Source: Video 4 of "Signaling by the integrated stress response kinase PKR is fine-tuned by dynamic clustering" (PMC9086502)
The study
PKR is a kinase that detects double-stranded RNA and, as part of the integrated stress response, phosphorylates the translation factor eIF2α. The authors use live microscopy to examine how PKR behaves in human H4 neuroglioma cells when it is activated. The cells stably express human PKR tagged with the red fluorescent protein mRuby, and their own PKR is depleted by CRISPR interference.

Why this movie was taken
It is part of a survey of where PKR lies relative to membrane-bound organelles. Cells were transfected with 2 µg/ml poly I:C, a synthetic double-stranded RNA mimic that activates PKR, 60 min before imaging began. Red is mRuby-PKR; green is Mitotracker green, a dye that labels mitochondria. It is a single merged view from live superresolution spinning-disc microscopy at 37°C. Images were taken every second for 5 min; the printed clock runs from 0 to 300 s, counted from the start of imaging. Scale bar 2 µm.

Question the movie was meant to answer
How is the mRuby-PKR signal arranged relative to the mitochondria, and does that relationship change or stay the same over 5 min?

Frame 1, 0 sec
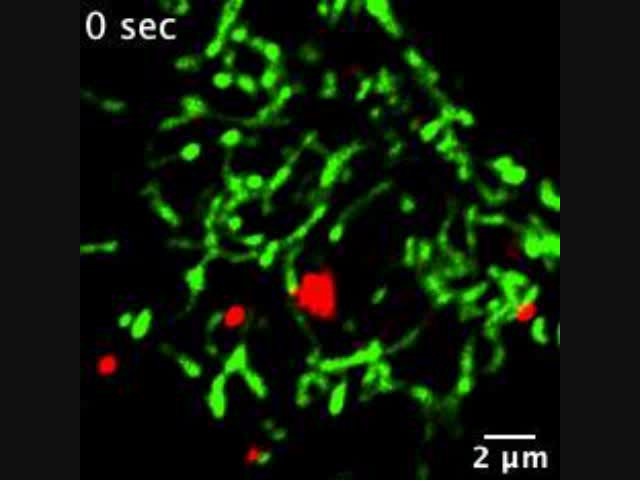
PKR normally sits in the cytosol as an inactive monomer. Its double-stranded RNA-binding domains let several copies line up on one RNA, so their kinase domains pair, phosphorylate each other and then phosphorylate eIF2α, which slows translation initiation. About an hour after poly I:C entered this H4 cell, mRuby-PKR is concentrated in a few compact clusters: one about 1.5-2 µm across, and several of under 1 µm. Long poly I:C strands carrying many PKR molecules could probably seed such assemblies, but the RNA is unlabelled, so this frame cannot show that. Any dilute cytosolic PKR falls below the display range, so how much remains outside the clusters is unknown.

The mitochondria form branched tubules mixed with short rods and round fragments, a network that motors, fission and fusion normally keep rearranging. PKR does not coat it: most mitochondria have no cluster nearby. The largest cluster abuts the tip of one tubule, with a small spot of overlapping signal. Another cluster overlaps the dense network nearby, one adjoins a small fragment, and one lies well clear. The movie tests whether these contacts last, as tethering would predict, or come and go as crowded neighbours move; a single frame cannot separate the two.

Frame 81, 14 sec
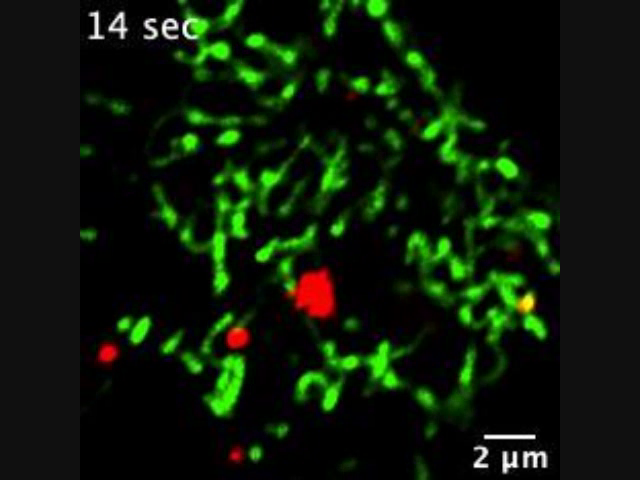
The PKR clusters hold together as compact bodies while the mitochondria reshape around them, and they do not all move alike. The largest cluster barely shifts. The small overlap noted earlier now looks like a PKR protrusion or satellite on its side, and the tubule tip stays against it although the tubule above bends and shortens. A smaller cluster travels about 0.8 µm, in uneven steps, toward a forked mitochondrion whose arms fold together. It stays beside a thin curved mitochondrion that changes shape too.

At the cell's lower edge, a cluster and its small mitochondrial neighbour drift the same way, but a gap opens between them, so that contact is loose. The cluster in the dense network overlaps mitochondrial signal more strongly only at the end, perhaps because a tubule passed above or below it. The cluster lying clear also moves, so motion needs no visible mitochondrial partner. Shared cytoplasmic flow or crowding could explain the drift; tethering remains possible for the largest cluster.

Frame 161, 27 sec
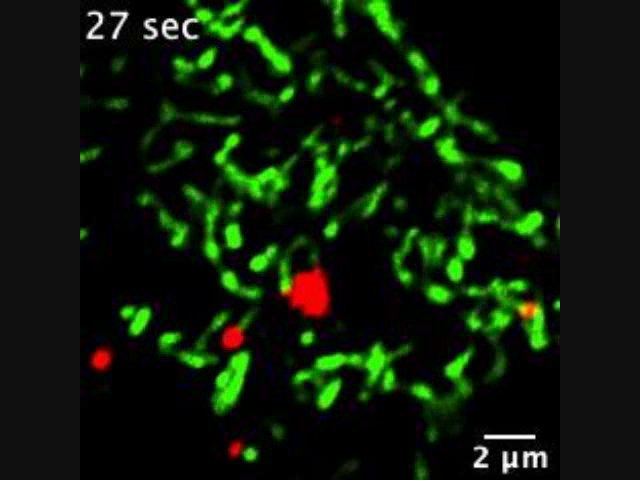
The mitochondrial network keeps remodelling within seconds, while each PKR cluster stays compact and moves little, about 0.3 µm or less. Just above the largest cluster, a mitochondrial tubule shortens to a stubby rod by about 20 s, probably by fission, though part of it could have left focus. The tubule tip stays at this cluster's side protrusion while the tubule behind it bends into an arch over the PKR body. That contact has now lasted 27 s, which favours attachment but does not exclude trapping between two slow neighbours.

Elsewhere contacts fluctuate. Mitochondrial signal overlaps the edge of the mid-sized cluster at 16 s and fades within seconds, leaving a thin tubule alongside. Overlap in the dense network also weakens, although the cluster stays at the end of a rod, supporting passage of a tubule above or below. At the lower edge, the gap narrows again: this pair stays close without rigid coupling. Remodelling does not visibly pull PKR apart or draw it along mitochondria.

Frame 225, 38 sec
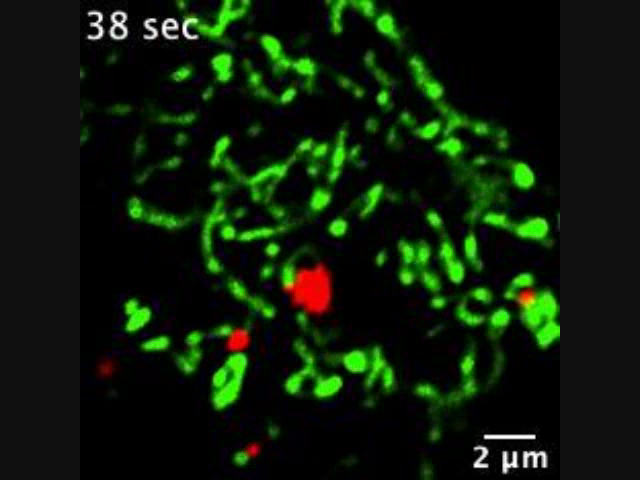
The mitochondria remodel faster than the PKR clusters move, and neighbours can trade places. At the lower edge, the small cluster and its mitochondrial fragment pass each other around 34 s and finish on opposite sides, still close. This rules out a fixed side-by-side arrangement, though a flexible link or movement at different depths could explain it.

Above the largest cluster, a thin mitochondrial tubule extends a few micrometres between about 30 and 36 s, a speed consistent with motor-driven pulling, although tilting into focus could contribute. Below it, a thick rod shortens into a rounded body and thin tubules appear near the cluster's underside. Through all this the arched tubule keeps its place at the PKR protrusion, now for 38 s, and the cluster stays compact.

The cluster lying clear of mitochondria dims abruptly between 34 and 36 s. It probably left focus, since dissolution would have to be very fast.

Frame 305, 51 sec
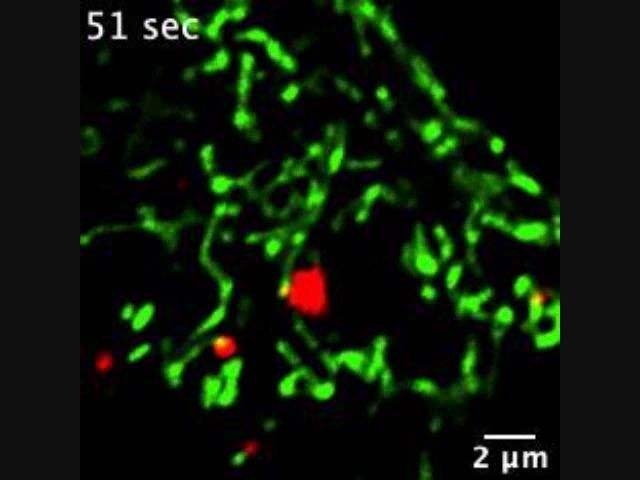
The mitochondria link into longer paths beside the PKR clusters, while the clusters stay compact. A tubule that ended near the mid-sized cluster at 38 s swings its free end across, and by 44 s runs continuously into the curved mitochondrion there. Fusion is likely, but one tubule lying over another would look similar, and the dye cannot show whether their contents mixed. The cluster shifts about 0.5 µm and gains mitochondrial overlap on its upper edge at 49-51 s; given the earlier brief overlap, this may also prove transient.

At the largest cluster, the arched tubule gives way to a straighter one reaching the network above, yet its tip stays on the PKR protrusion and overlaps it more. Persisting for 51 s through this rearrangement strengthens the case for attachment, without proving it.

The isolated cluster that dimmed earlier brightens again in place, supporting loss of focus over dissolution. The lower-edge pair stays close.

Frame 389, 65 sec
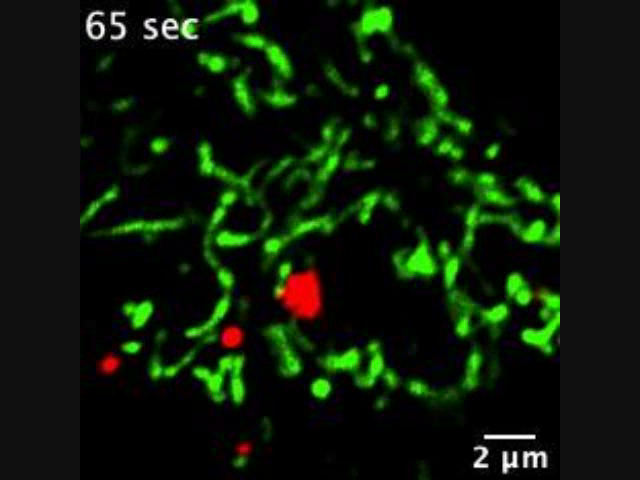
The mitochondria keep joining and separating around the PKR clusters, and the contacts now separate into lasting and brief ones. At the largest cluster, the tubule to the PKR protrusion thins and breaks up, leaving by 65 s a short piece beside the protrusion with a gap to the network above. Fission probably cut it, though the connecting stretch may have left focus. That the end stays behind favours local attachment over the network simply holding it there, but slow neighbours could still look this way.

The mid-sized cluster's overlap shifts from its upper edge to its side by 58 s and is gone by 63 s, so that contact was transient, as suspected. In the dense network, a rounded mitochondrion covers the cluster from about 52 s, and by 56 s only a weak mRuby-PKR signal remains over it, almost gone by 65 s. Loss of focus is likelier than abrupt disassembly, but the movie cannot yet separate them.

Above the largest cluster, mitochondria align into one long path around 58 s, then part by 63 s, consistent with brief fusion or mere crossing. Below it, a round mitochondrion loses its bridge to a neighbour, probably by fission. The other PKR clusters neither spread along these membranes nor break up with them.

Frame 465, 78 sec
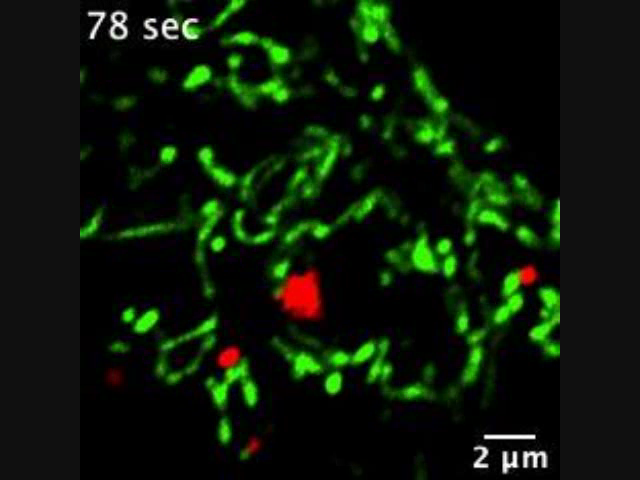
The mitochondria undergo what look like fusion and fission within seconds, while the compact PKR clusters exchange some neighbours and keep others. Beside the mid-sized cluster, the long tubule's lower end meets the far end of the curved mitochondrion by about 71 s. The tubule then thins and parts higher up by 75-78 s, leaving a looped piece. Apparent fusion followed by fission fits, although overlap and focus changes could contribute.

The mid-sized cluster briefly overlaps the curved mitochondrion's tip at 68-70 s, separates, then moves about 0.7 µm to the forked mitochondrion. It therefore is not bound permanently to one partner. The cluster in the dense network, almost lost at 65 s, returns bright within about 2 s, first overlapping a mitochondrion and then standing at its edge by 71 s. So quick a return supports re-entry into focus over new assembly, if it is the same body. It ends beside a chain of mitochondria.

At the largest cluster, the short mitochondrial piece cut off from the network stays at the PKR protrusion through 78 s, further favouring local attachment. The lower-edge pair also stays together. The isolated cluster fades again, probably by leaving focus, as before.

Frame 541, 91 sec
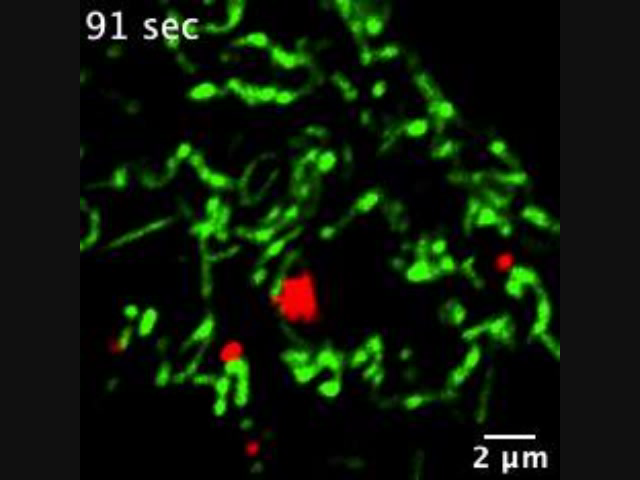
The PKR cluster in the dense network changes from overlapping its mitochondrion to resting at its edge. It overlaps the mitochondrial tip at 82-83 s, then withdraws from that overlap and stays close to the same mitochondrion through 91 s, ending about 1 µm from its starting place. Meanwhile the mitochondrial chain breaks below it, probably by fission, and the upper piece appears to join a neighbouring tubule into a hook, although overlap could mimic fusion. The cluster and the hook are still nearly touching, so this interval cannot show whether they are linked or merely crowded together.

The mid-sized cluster stays beside the forked mitochondrion while the fork's arms rearrange and apparently link to the looped mitochondrion nearby. At the largest cluster, mitochondrial signal persists at the PKR protrusion through 91 s, now as a thin tubule extending upward, so this remains the one lasting contact.

At the lower edge, the cluster and its small mitochondrion trade sides a second time, at 80-82 s, then touch until the gap opens to about 0.5 µm by 91 s. They are not held in a fixed orientation, and any link would have to be loose. The isolated cluster brightens, then dims again, while a thin mitochondrion reaches its side, so it is no longer isolated.

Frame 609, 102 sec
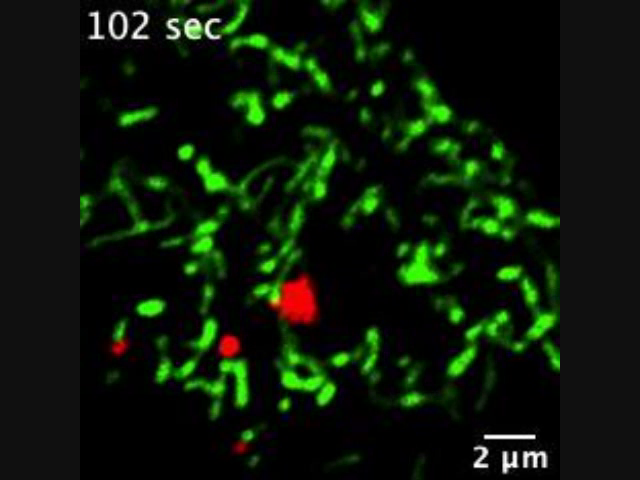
The mitochondria keep dividing and rejoining while PKR stays compact, and the loose contacts re-form as readily as they break. At the lower edge, the small cluster closes its gap of about 0.5 µm and touches its mitochondrial fragment again by about 94 s. This repeated approach fits confinement in one pocket of cytoplasm or a flexible link.

At the largest cluster, mitochondrial signal stays on the PKR protrusion through 102 s, and a second short mitochondrion arrives beside it from about 98 s. The formerly isolated cluster brightens by 95 s and keeps its new thin neighbour. The mid-sized cluster remains close to the fork.

The cluster in the dense network separates clearly from the hook at about 93 s, so that contact was reversible. It fades from about 97 s and is gone by 101 s. Meanwhile the hook's end breaks off, probably by fission, and swings onto the place where PKR was last seen. The fading began before the mitochondrion arrived, so covering alone does not explain it; leaving focus is likely, though disassembly cannot be excluded unless it returns.

Away from PKR, a tubule swings down to meet the side of a straight one by 96 s, and this apparent fusion junction holds to 102 s, so remodelling does not require a nearby cluster.

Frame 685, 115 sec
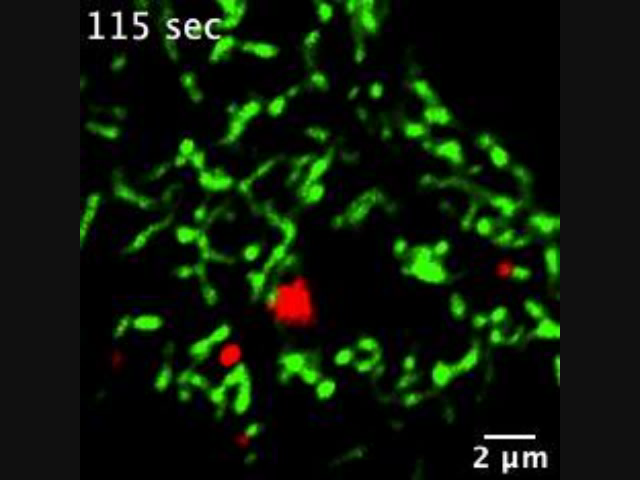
The PKR cluster that vanished from the dense network appears to return. Until 110 s a short mitochondrion occupies its place, with at most a trace of mRuby-PKR at its edge around 104-106 s. A small cluster emerges faintly beside that mitochondrion at 111-112 s and is bright by 115 s, within about 0.3 µm of where PKR was last seen. If it is the same body, it had left focus rather than disassembled, and it has come back next to a mitochondrion, so proximity can be regained after release.

At the largest cluster, mitochondria draw together above the PKR protrusion, then form one wavy path by 115 s. Mitochondrial signal stays at the protrusion throughout, although the overlap weakens after about 108 s. Below, the thin tubule reaching toward the cluster's underside is lost by about 111 s, and the ring-shaped mitochondrion becomes compact, rounded pieces, probably through fission, with focus change possible.

The mid-sized cluster hardly moves while a rod swings alongside it, so a contact can also form by mitochondrial movement. The formerly isolated cluster dims again and is separated from its thin neighbour by 115 s, making that contact temporary. The lower-edge pair stays together.

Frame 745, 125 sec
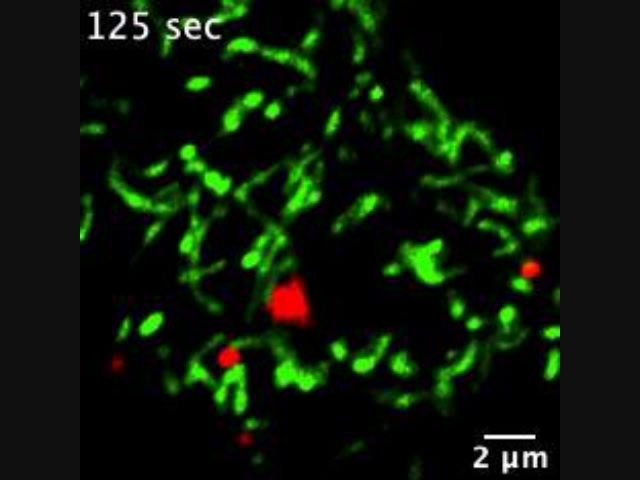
The mitochondria now build an arch over the mid-sized PKR cluster, while the cluster itself stays compact and moves little. The neighbouring rod curves around it by 120 s, extends, and by 123 s appears continuous with the mitochondria below the largest cluster. Elongation followed by fusion is likely, though overlap could look similar. By 125 s the cluster meets the arch, where mitochondrial signal is interrupted; PKR may simply lie across it, so this is not evidence of cutting.

At the largest cluster, the wavy path straightens by 118-121 s. The PKR protrusion and its overlap become hard to see from about 120 s, but thin tubules still run alongside. The lasting relationship is therefore better called proximity than fixed attachment at one point.

The cluster in the dense network shifts about 1 µm between 121 and 123 s, then slightly overlaps a short mitochondrion. Motor transport or a brief flow could move it this fast, although a second cluster entering focus is possible. The lower-edge pair stays close.

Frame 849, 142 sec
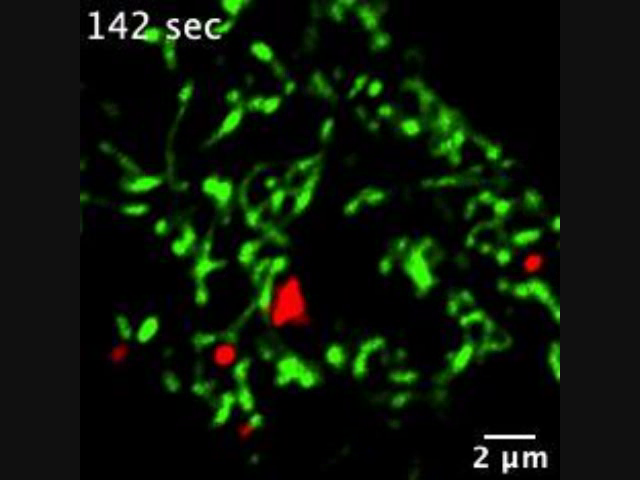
Mitochondria keep reaching for and joining one another away from PKR, while the PKR clusters stay compact. In the network above the clusters, a thin tubule emerges at about 133 s and spans almost 3 µm by 134-135 s. It then curls back, straightens to 3-4 µm and by 142 s appears continuous with an oval mitochondrion. In other cells, the kinesin KIF5B extends and retracts such tubules along microtubules before they fuse (PMC7478960). Here fusion remains unproven, and gaining almost 3 µm in about 2 s is fast enough that part of the tubule probably tilted into focus.

At the largest cluster, the overlap at its side reappears from about 128-130 s, so its earlier disappearance was probably loss of focus or brief displacement. A tubule still lies there at 142 s, supporting lasting proximity through a shifting local contact. A thin mitochondrial strand now runs from there toward the mid-sized cluster, whose arch breaks up and whose fork separates into rods; that cluster hardly moves.

The dense-network cluster overlaps a mitochondrion around 131-135 s, then stands clear by 142 s, another reversible contact. The lower-edge pair touches again.

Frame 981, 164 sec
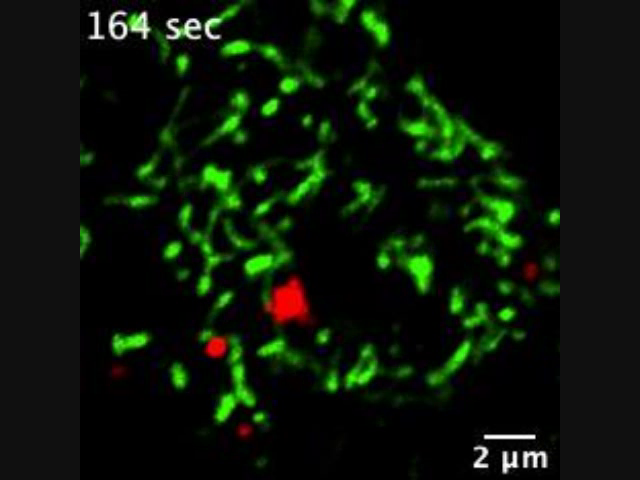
The mitochondria beside the largest PKR cluster change shape, yet their contact with it persists. Mitochondrial signal overlaps the cluster's side through 160 s while the mitochondrion above gathers into a thick rod, joined to the contact by a thin strand that is faint by 164 s. The cluster's outline changes from triangular to knobbly, perhaps by rotation or internal rearrangement, without PKR spreading along the membrane. Below it, a mitochondrial clump opens into a curved tubule between 153 and 157 s, then separates into rods. A side arm from the branched mitochondrion reaches the thick rod around 157 s and withdraws by 164 s, a brief bridge or crossing.

At the mid-sized cluster, the strand from the largest cluster is lost by 146 s. A new mitochondrial arch forms by 153 s and breaks up by 164 s, while the cluster shifts only about 0.5 µm. The dense-network cluster overlaps a tubule tip around 149 s and is clear by 160 s, another reversible contact. The formerly isolated cluster dims as two neighbouring mitochondria probably fuse. The lower-edge pair separates slightly but stays close.

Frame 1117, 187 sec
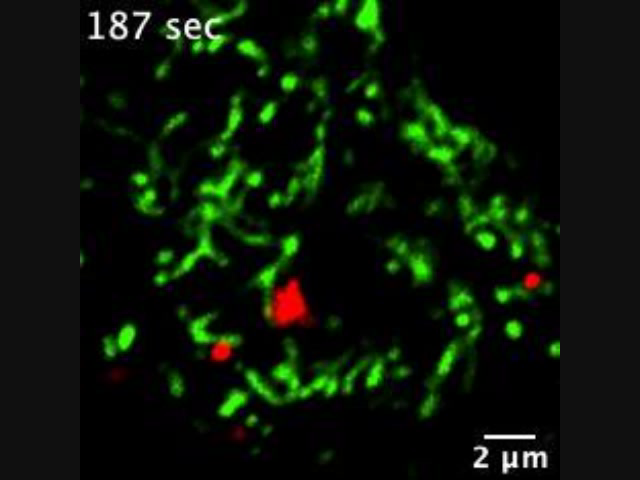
The mitochondria around the mid-sized PKR cluster appear to divide and rejoin without carrying it off. At 168-172 s the tip of the neighbouring tubule separates as a round fragment, probably by fission, leaving the cluster pressed between two small mitochondria that overlap its upper edge. By 181-183 s the two meet across that edge and form a thin bridge. Fusion is likely, though crossing could look similar. Overlap with the cluster rises and falls but recurs through 187 s. The cluster shifts only about 0.3 µm and does not deform.

Beside the largest cluster, the thick rod rounds up by 175-179 s, then stretches into a tubule continuous with the one above by 183 s. The mitochondrial strand at the PKR protrusion is faint around 170-175 s and overlaps it more clearly again by 187 s, so this neighbour again persists through remodelling, although the contact itself weakens for several seconds. Below, separate rods link into a long chain by 179-183 s, and a thin strand rises toward the cluster before shortening.

The dense-network cluster brightens by 168 s in nearly the same place, favouring return to focus over assembly, and touches a mitochondrion by 187 s. The lower-edge pair touches around 168-172 s, then loosens slightly.

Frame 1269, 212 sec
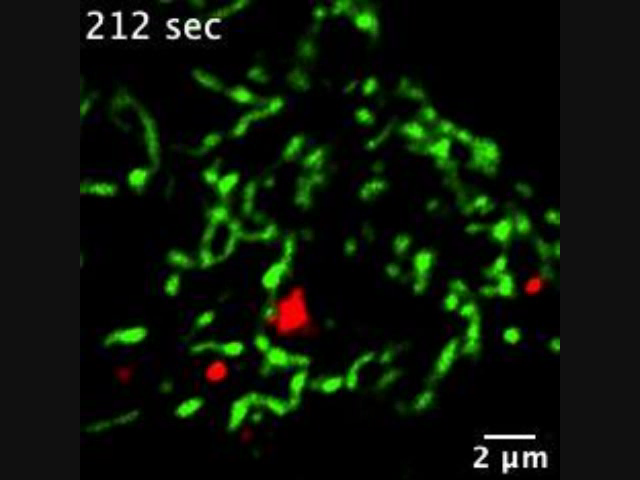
The mid-sized PKR cluster now lets go of its mitochondrion, so its long association with these neighbours was also reversible. It touches the mitochondrial bridge through about 206 s while that bridge lengthens into an L-shaped tubule, then separates at 207 s, comes close to it again at 210-211 s, and stands about 0.3 µm clear at 212 s. By then it lies about 0.8 µm from its 187 s position. PKR stays compact, and the mitochondrion neither follows it nor visibly holds it back.

The largest cluster keeps a mitochondrion at its side, though the signal reaching the protrusion is weak around 190-196 s, as new mitochondria approach. A thin strand reaches its underside by 191 s and nears the protrusion by 199 s. By 208 s the mitochondria above and below appear to form one path past the cluster; by 212 s it has broken up below, yet the upper tubule still ends at the protrusion. Brief fusion then fission fits, as does mere crossing.

Above, the fork's arms rejoin the network and close into a ring by 208 s, probably by fusion. The dense-network cluster hardly moves as its mitochondrial partner withdraws, so contacts can end from either side. The lower-edge pair stays close.

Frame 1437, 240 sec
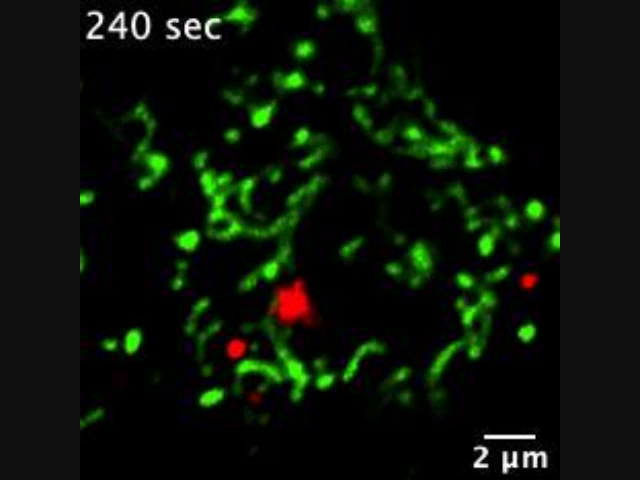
The mid-sized PKR cluster regains mitochondrial contact within seconds of its release, then leaves again. A thin mitochondrion curls down to overlap it at 217 s, and a curved one lies beside it through 231 s. PKR then moves about 1.1 µm toward the largest cluster by 240 s, staying compact, and ends near another mitochondrion's tip. Mitochondria and the lower-edge pair around it also shift inward, so local cytoplasmic flow or cell contraction could carry them together; shared motion here does not require tethering.

At the largest cluster, the upper rod feeds a thin strand to the PKR protrusion until about 231 s, then swings aside by 240 s. The clump below lengthens into a tubule reaching toward the same side, so the contact may be changing partners.

Above, a mitochondrial arm bends into that rod by 221 s and stays continuous, making fusion likelier than crossing. The dense-network cluster moves little and ends clear of mitochondria.

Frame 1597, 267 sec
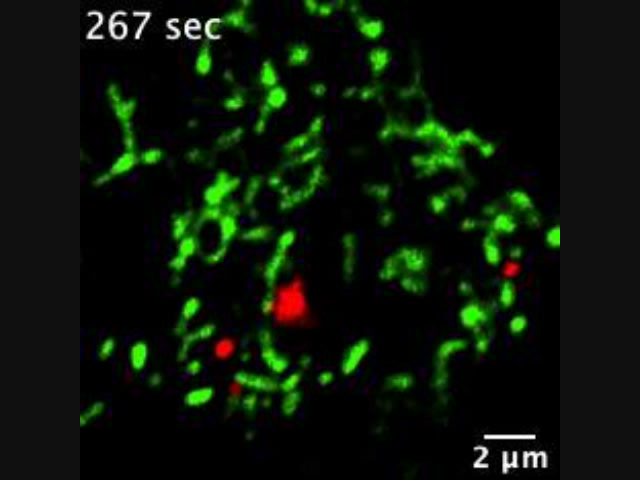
The largest PKR cluster regains mitochondrial contact after its clearest break so far. From 240 to about 250 s no clear mitochondrial signal reaches the PKR protrusion, although the rod above stays close and is joined to the network at 245 s. At 251-253 s a small mitochondrial spot appears on the protrusion, separate from that rod, which has by then parted from the network, probably by fission. The rod reaches the spot from about 260 s and by 267 s is a tubule ending there. The upper mitochondrion is therefore again the partner, which weakens my suggestion of a switch, but the contact was interrupted. The tubule from below curls back, then approaches without clearly bridging the gap.

The mid-sized cluster returns about 0.9 µm toward its earlier neighbours by 253 s, then drifts about half of that back by 267 s. An oval mitochondrion and a small PKR cluster below it shift the same way during the return, supporting local cytoplasmic motion over tethering. That small cluster overlaps mitochondrial signal at 253 and 262 s but nearly vanishes between, probably by leaving focus. The dense-network cluster drifts about 0.8 µm to lie between mitochondria.

Elsewhere a hooked mitochondrion becomes three-armed by 262 s, and a ring widens, all without PKR.

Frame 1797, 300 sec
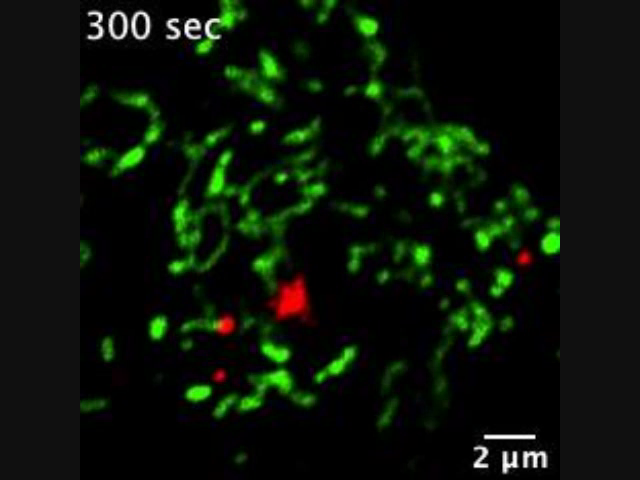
The mid-sized PKR cluster reaches a mitochondrion by its own displacement, but only at the very end. After drifting within a small area until 289 sec it shifts about 0.9 µm, some 0.6 µm of it in the last second, and overlaps a rod's tip at 300 sec. The rod and the small cluster below move much less, so a short transport step or local crowding fits better here than broad flow. The overlap is seen at this final moment alone, so whether it lasts is unknown. The small cluster clears its mitochondrial neighbours, and the dense-network cluster drifts away from its own.

At the largest cluster, overlap on the protrusion lasts to about 281-285 sec and is gone by 289 sec. The tubule stays nearby while its upper end joins the network through a thin bridge, probably by fusion. Even this most persistent partner is therefore a lasting neighbour, without proof of a tether.

Across five minutes, mitochondria remodel continuously while PKR remains in compact, mostly separate bodies. Their contacts are largely reversible and could be incidental; this movie does not suggest that PKR is stably recruited to mitochondria, and it does not report kinase activity.

